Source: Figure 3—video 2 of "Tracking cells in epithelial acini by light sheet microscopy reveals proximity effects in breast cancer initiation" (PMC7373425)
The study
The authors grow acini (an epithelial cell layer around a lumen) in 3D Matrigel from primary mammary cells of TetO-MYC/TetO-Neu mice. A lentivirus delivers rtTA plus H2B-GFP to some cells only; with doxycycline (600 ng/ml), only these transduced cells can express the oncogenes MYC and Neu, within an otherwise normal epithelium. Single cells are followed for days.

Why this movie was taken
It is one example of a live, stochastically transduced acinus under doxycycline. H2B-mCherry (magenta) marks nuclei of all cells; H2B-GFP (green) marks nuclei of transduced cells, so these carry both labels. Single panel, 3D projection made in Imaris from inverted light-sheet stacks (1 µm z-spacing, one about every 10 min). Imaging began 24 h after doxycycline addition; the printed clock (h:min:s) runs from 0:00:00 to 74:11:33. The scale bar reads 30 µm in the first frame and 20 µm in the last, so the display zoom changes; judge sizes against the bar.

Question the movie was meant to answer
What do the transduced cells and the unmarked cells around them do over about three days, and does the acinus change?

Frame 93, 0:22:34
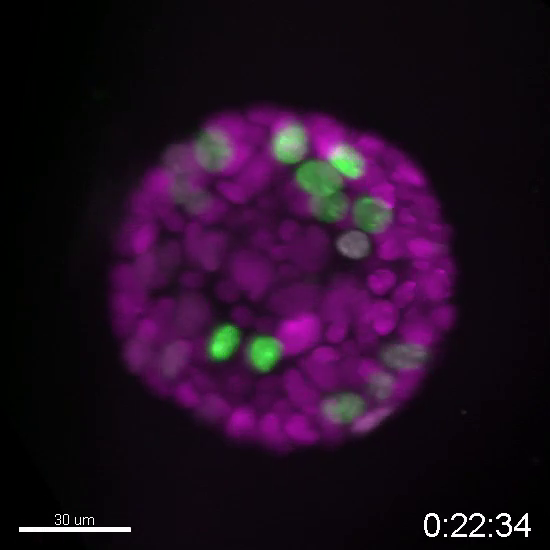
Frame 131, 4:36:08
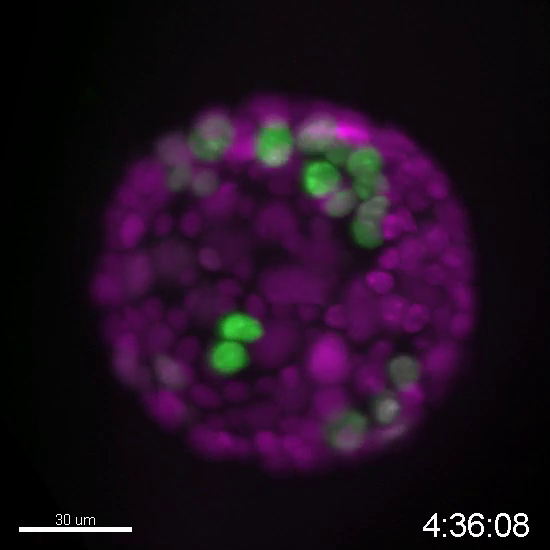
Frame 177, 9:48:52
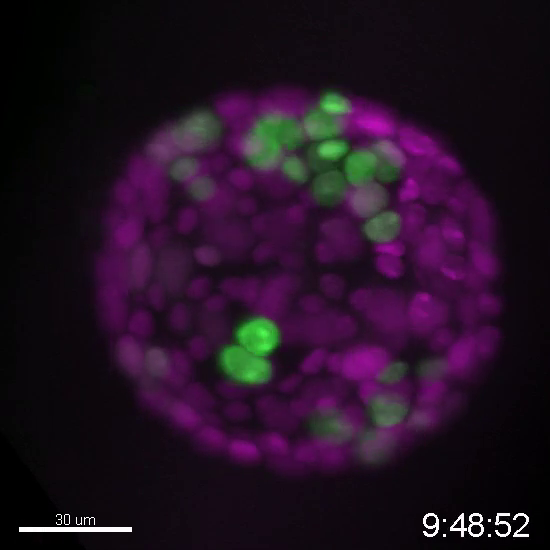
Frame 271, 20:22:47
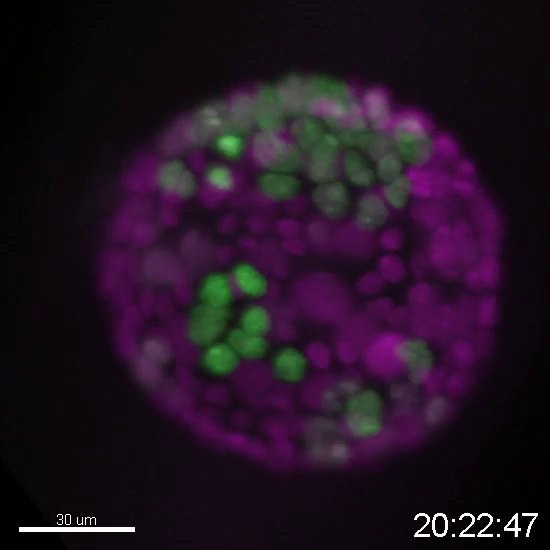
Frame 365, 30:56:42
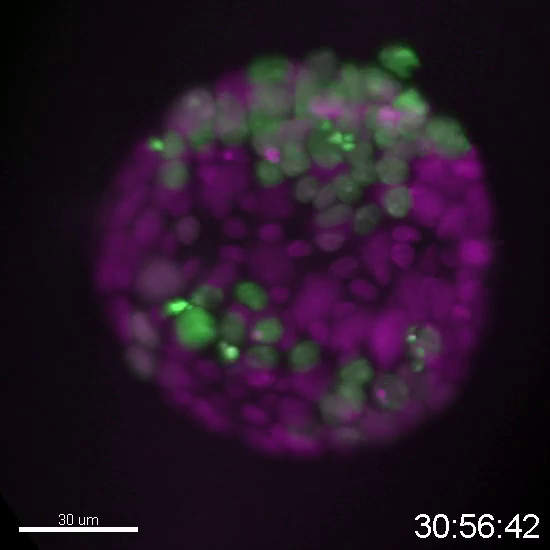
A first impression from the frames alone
Founding neighbourhood seems to predict fate: the single-cell clone booms and collapses while groups that began with several mutant neighbours persist. Frames: one isolated, very GFP-bright cell in telophase gives 2, 4, then 8 relatives by about 20 h and only one intact nucleus by 74 h. The patch, which starts with about six adjacent transduced nuclei, and the looser second cluster also divide and lose cells, yet both remain populated. Inference: mutant cells may support one another's long-term survival by local paracrine signals, niche remodelling or dilution of contact with normal cells. Isolated cells would then be able to divide but not persist. GFP level differs between groups too, so a dose effect is confounded with neighbourhood. By about 20 h the clone is itself an eight-cell group, which argues that group size alone is not enough.

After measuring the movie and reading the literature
Lone cancer-gene clone grows, then dwindles; patches persist
In this one cultured mammary acinus, a bright pair of sister cells switched on for cancer genes grew to eight and died back to one, while two of two groups that began with several such cells ended larger; the source paper already measured this contrast across 20 acini as its main result.

What cannot be tested comes first. One acinus with one bright clone and two multi-founder groups cannot separate neighbourhood from oncogene level or chance, and no MYC/Neu stain exists for these tracked cells.

The observation is real. A bright pair, still condensed as in late division, becomes four nuclei by 12 h and eight by 21 h. Two apparent sisters then fragment within about 13 minutes, and an image-continuity test finds no splice there. The rest dwindle over 50 h to one intact nucleus. 'Boom' is right; 'collapse' is mostly attrition. Two of two multi-founder groups end larger: the patch goes from 729 to 2030 and back to 1666 um2, the second cluster from 275 to 459.

Dose explains less than it first seemed to. Object means rank the clone first, but four patch nuclei match the clone's peak GFP at the start, and these lie in a group that persisted. Within the clone the brightest nucleus died first or jointly first at two checks and the dimmest of the last five survived, yet the order in between is mixed. GFP is only a proxy for virus expression.

The strong form of the idea, that isolated cells can divide but not persist, fails on counts. In Fig 4a, which appears to show this acinus, 6 of 7 starting cells in the non-proliferative box leave a survivor, five without ever dividing. Video 3 agrees: its scattered cells mostly persist and do not grow out. What isolation predicts is absence of outgrowth, not loss. Even grouped founders differ: all six patch founders leave several descendants, but the second cluster is mostly one lineage.

The remaining, narrower claim is the source paper's headline. Its abstract says clusters form tumours and isolated cells do not, it cites this video, and across 20 acini and 150 transduced cells the number of transduced cells in a cluster is the only significant predictor. Fig 4 supplement 2a repeats the pattern with another single founder. Fig 3 supplement 3 seems to count this same acinus: 17 GFP cells, then 61, 82 and 76. The proposed mechanisms are in its Discussion and are untested here.

What is left is small: the clone is drawn as branching then ending lineages but called non-proliferative, and GFP level was not a modelled feature. Whether founder diversity matters beyond group size is open, and the second cluster speaks against it.

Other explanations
1. Oncogene dose: high expression drives division then MYC-type apoptosis. For: object means rank clone > patch > second cluster; within the clone the brightest of 8 nuclei at frame 277 is one of the first two to die, the brightest of 5 at frame 599 dies next, and the dimmest of those 5 survives. Against: four patch nuclei match the clone's peak GFP; the other early death ranked 4th of 8 and the second-brightest of 5 outlived two dimmer ones; very bright isolated nuclei in video 3 persist, though 5-35% saturated there. Patch brightness may be raised by overlap. GFP reports the virus, not MYC/Neu; nuclei brighten before division and death. Likelihood as main cause 0.25.
2. Chance or a heritable death-prone lineage: two apparent sisters died within one kept step (about 13 min). With one clone it cannot be excluded. 0.35; may co-occur with neighbourhood.
3. Numerical buffering: several founders rarely all fail, without cooperation. For: the second cluster is mostly one lineage. Against: 6 of 6 patch founders leave several descendants. 0.3.
4. Projection, focus, splice or phototoxicity: 0.05.
These overlap and need not sum to one.

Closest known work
PMC7373425 (opened, the source): same acinus, same contrast, same rule, with regression on 20 acini. What is left: the 8-cell peak and its death by fragmentation are drawn as lineages but described only as failure to expand.
PMC6548300 (opened): RasV12 MDCK cells, as single cells or small clusters in a normal monolayer, are extruded; normal-neighbour effect, but other oncogene, 2D, extrusion, and small clusters are not spared.
PMC2409914 (opened): Bax-dependent c-MYC apoptosis in mouse mammary tumours; supports the dose/apoptosis rival, no neighbourhood test.
PMC8933407 (opening of abstract only): zebrafish RasG12V cells become senescent and are eliminated.

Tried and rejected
Withdrawn from my first version: 'clone GFP falls below the patch by 21-24 h'. That zone mean was diluted by two dim nuclei and debris; single clone nuclei at frame 277 read 83-152, and at frame 301 clone objects (76-78) equal the patch (79).
Automatic patch counts: saturate at about 20-33 from overlap, so areas given. Automatic clone counts: include debris, so counted by eye. Saturation as cause of clone brightness: rejected here (under 1%), not in video 3. Splice as cause of the double death at frame 281: rejected. Video 1 as neighbourhood control: rejected. Dose as sole cause: weakened, not excluded.

